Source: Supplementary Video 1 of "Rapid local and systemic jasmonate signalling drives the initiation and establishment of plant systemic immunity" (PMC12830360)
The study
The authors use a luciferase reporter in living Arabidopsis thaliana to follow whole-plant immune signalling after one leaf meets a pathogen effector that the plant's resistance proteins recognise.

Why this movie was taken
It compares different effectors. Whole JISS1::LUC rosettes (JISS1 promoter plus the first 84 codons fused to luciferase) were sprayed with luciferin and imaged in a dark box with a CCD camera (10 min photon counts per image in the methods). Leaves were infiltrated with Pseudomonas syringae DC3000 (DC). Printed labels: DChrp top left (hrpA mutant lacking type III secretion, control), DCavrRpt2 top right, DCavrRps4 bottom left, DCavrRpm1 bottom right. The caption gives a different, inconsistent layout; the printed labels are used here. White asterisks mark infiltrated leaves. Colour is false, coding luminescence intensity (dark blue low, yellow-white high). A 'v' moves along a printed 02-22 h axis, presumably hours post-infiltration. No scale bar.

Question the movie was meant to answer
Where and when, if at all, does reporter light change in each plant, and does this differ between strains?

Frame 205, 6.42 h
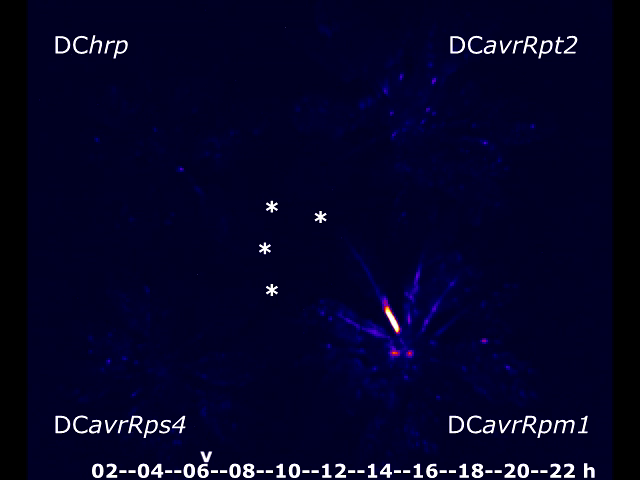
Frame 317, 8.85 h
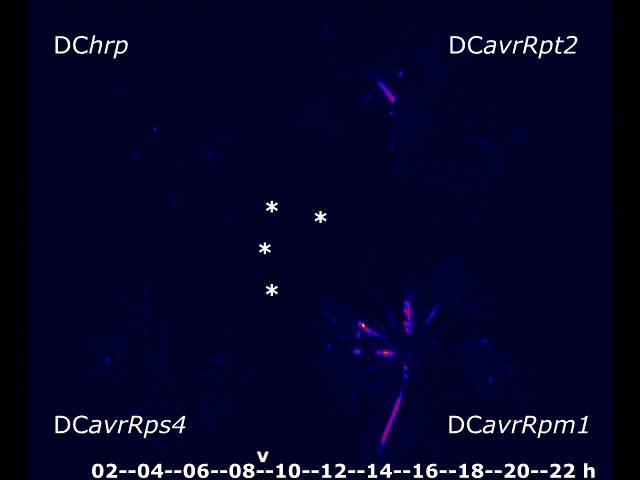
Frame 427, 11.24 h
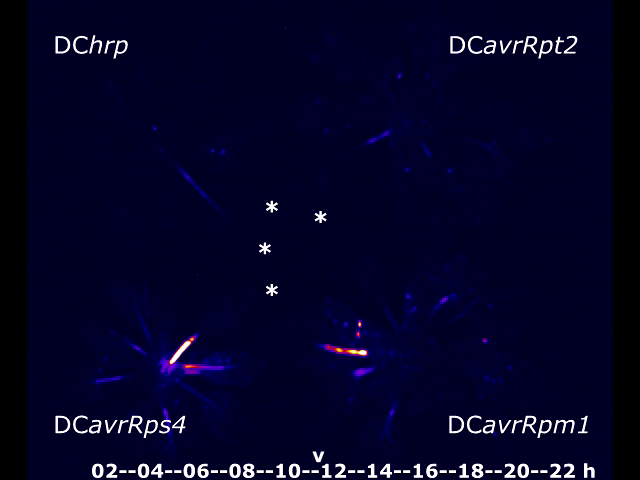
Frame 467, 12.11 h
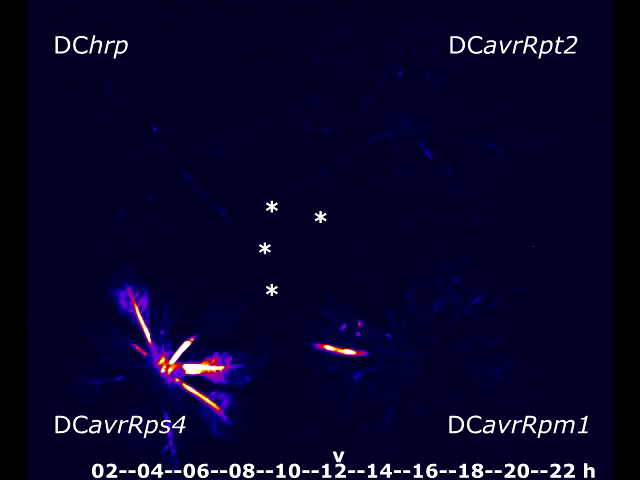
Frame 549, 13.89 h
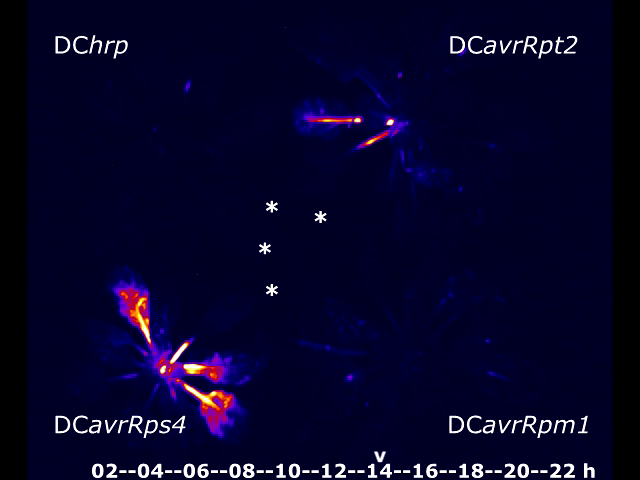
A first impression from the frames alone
Leaves that responded weakly or not at all in the first pulse are the ones that later light along their midribs. Frames: the strongly branched neighbour and the two neighbours on the other side of the infiltrated leaf saturate their midribs early, and later relight at most in petiole segments or faintly. The far-side leaf, without a clear early vein response, lights along a long stretch at 7.4-9 h, and the weak fourth leaf gives the strongest late midrib at 11-12 h. Inference: this inverse relation resembles refractoriness, in which a tissue that has fired is temporarily unable to fire again while unfired tissue stays available to a lingering or secondary signal. Local luciferin depletion in early responders would give the same pattern and must be excluded.

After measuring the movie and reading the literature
Late vein lighting gives no evidence of refractoriness
In one Arabidopsis plant responding to a recognised bacterium, some leaf veins light up hours after the main flash, but leaves that had flashed relit about as often (2 of 4) as leaves that had not (2 of 5), so this movie gives no evidence that flashing made leaves temporarily unresponsive.

The tests that would settle refractoriness (replicates, fresh luciferin, a second challenge) cannot be run on this movie, which has one DCavrRpm1 plant.

The first reader proposed that leaves which flashed at about 4 h were temporarily unable to flash again, leaving unfired leaves to light later. Late light is real. The leaf opposite the infiltrated one has no early rise and peaks at 8.4 h, and two strong early neighbours relight weakly. But counting all scored leaves, 2 of 4 strong early responders relit and 2 of 5 unfired leaves lit late (Fisher p 1.0). The brightest late midrib, W, had fired along the same line at 4.2 h before burning brighter at 11.9 h. The N petiole refired near saturation, though its blade did not. Half of the late-lit area had fired before.

Some measurements lean the other way. Restricting to responding leaves gives rho -0.45, to five clear midribs -0.60, neither significant; pixel-wise correlation is -0.31, partly forced by selection; and strong rebounds become somewhat rarer with early amplitude. The sample cannot exclude a weak inverse relation, a refractory time under about 3.5 h, or one limited to blades.

Nor is a previous pulse needed. The DCavrRpt2 plant has petiole events at 5-9 h before its main pulse, although its infiltrated leaf may already be responding, and the type III-deficient plant has a faint streak at 10.8 h. The simplest account is uneven timing among leaves. The paper reports later surface potentials in the opposite leaf, from about 7 h, but a replicate shows an adjacent leaf equally late. Linking these to late light is inference. Vascular connections, luciferin depletion in two neighbours and paperclip contact are possible and untested.

I also tested what might remain as new: slow base-to-tip travel. It holds for 3 of 5 late events in this plant, but also for the DChrp streak and one DCavrRpt2 event, so it is not specific to immunity here. Other plants in the paper, as single-region traces, show no second late peak.

The paper plots one adjacent leaf per plant and does not mention the late leaves in passages read; its later review, in the passages found, does not either. Seen: late, staggered vein light in one plant. Untested: why. The proposed rule is not supported.

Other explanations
1. Refractoriness (first reader), about 12%. For: WNW and NE; negative correlations in subsets and pixels. Against: W and N refire (2 of 4); 3 of 5 unfired leaves stay dark or faint. A refractory time shorter than ~3.5 h, or limited to blades, is untested: only N's petiole, not its blade, refired. Fig. 1d shows two maxima about 3.5 h apart in the adjacent leaf, but the first occurs in all strains and may be handling or fresh luciferin.

2. Luciferin depletion in early leaves, about 12%. Untested; Methods describe a spray before inoculation and no resupply. Against as a general cause: W midrib and N petiole reach near-saturation again. Bright DCavrRps4/DCavrRpt2 pulses at 12-15 h show substrate can last in other plants. It may still explain WNW and NE.

3. Vascular position, a possible contributor to the best explanation (not exclusive). For: jasmonate patterns after wounding follow leaf connections (PMC6218591). Untested: leaf numbers cannot be read.

4. Paperclip or contact, a possible contributor. Petioles were held with paperclips; gaps across petioles are visible in ED Fig. 3A and a similar gap interrupts W, with aligned spots at x about 360. JISS1::LUC is wound-responsive. No clip can be seen directly.

5. Display artefact as the whole cause, under 3%: background stays within ~2 counts after 3 h and no near-identical frames were found. Saturation does clip the early peaks.

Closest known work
Nearest: PMC12830360 (source, opened). Same: the opposite leaf responds later electrically. Differs: electrical rather than luciferase; no relation to prior firing.
PMC13491305 (2026 review, passages opened): restates 3.5-5.5 hpi JISS1::LUC spread and later potentials in the opposite distal leaf; the passages found mention no late luciferase phase or refractoriness.
PMC6218591 (passages opened): jasmonates and JAZ10 after wounding follow vascular connections. Differs: wounding, one time point.
PMC6778210: not in the open collection, not read. Searches 28, 35 and 39 gave nothing closer by title and abstract.
Left as new: only an undiscussed description of late base-to-tip light in this one plant, not specific to immunity on present evidence.

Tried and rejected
Leaf and pixel correlations, including the negative ones, are given above. Integrated light lets first-pulse decay leak into the late window, so prominence and rebound were used. A base-to-tip test across plants came out against immune specificity. My first report called the first W pulse near-simultaneous: most midrib positions peak 4.08-4.30 h, within one or two exposures, but N's first pulse spans 4.08-4.73 h, so a sharp contrast between fast first and slow late travel is not claimed. It also called DChrp untreated-looking; DChrp is a bacterial control lacking type III secretion. Close to S's base, two spots peak later or out of order (9.24, 8.42 h). No absolute speed: no scale bar.

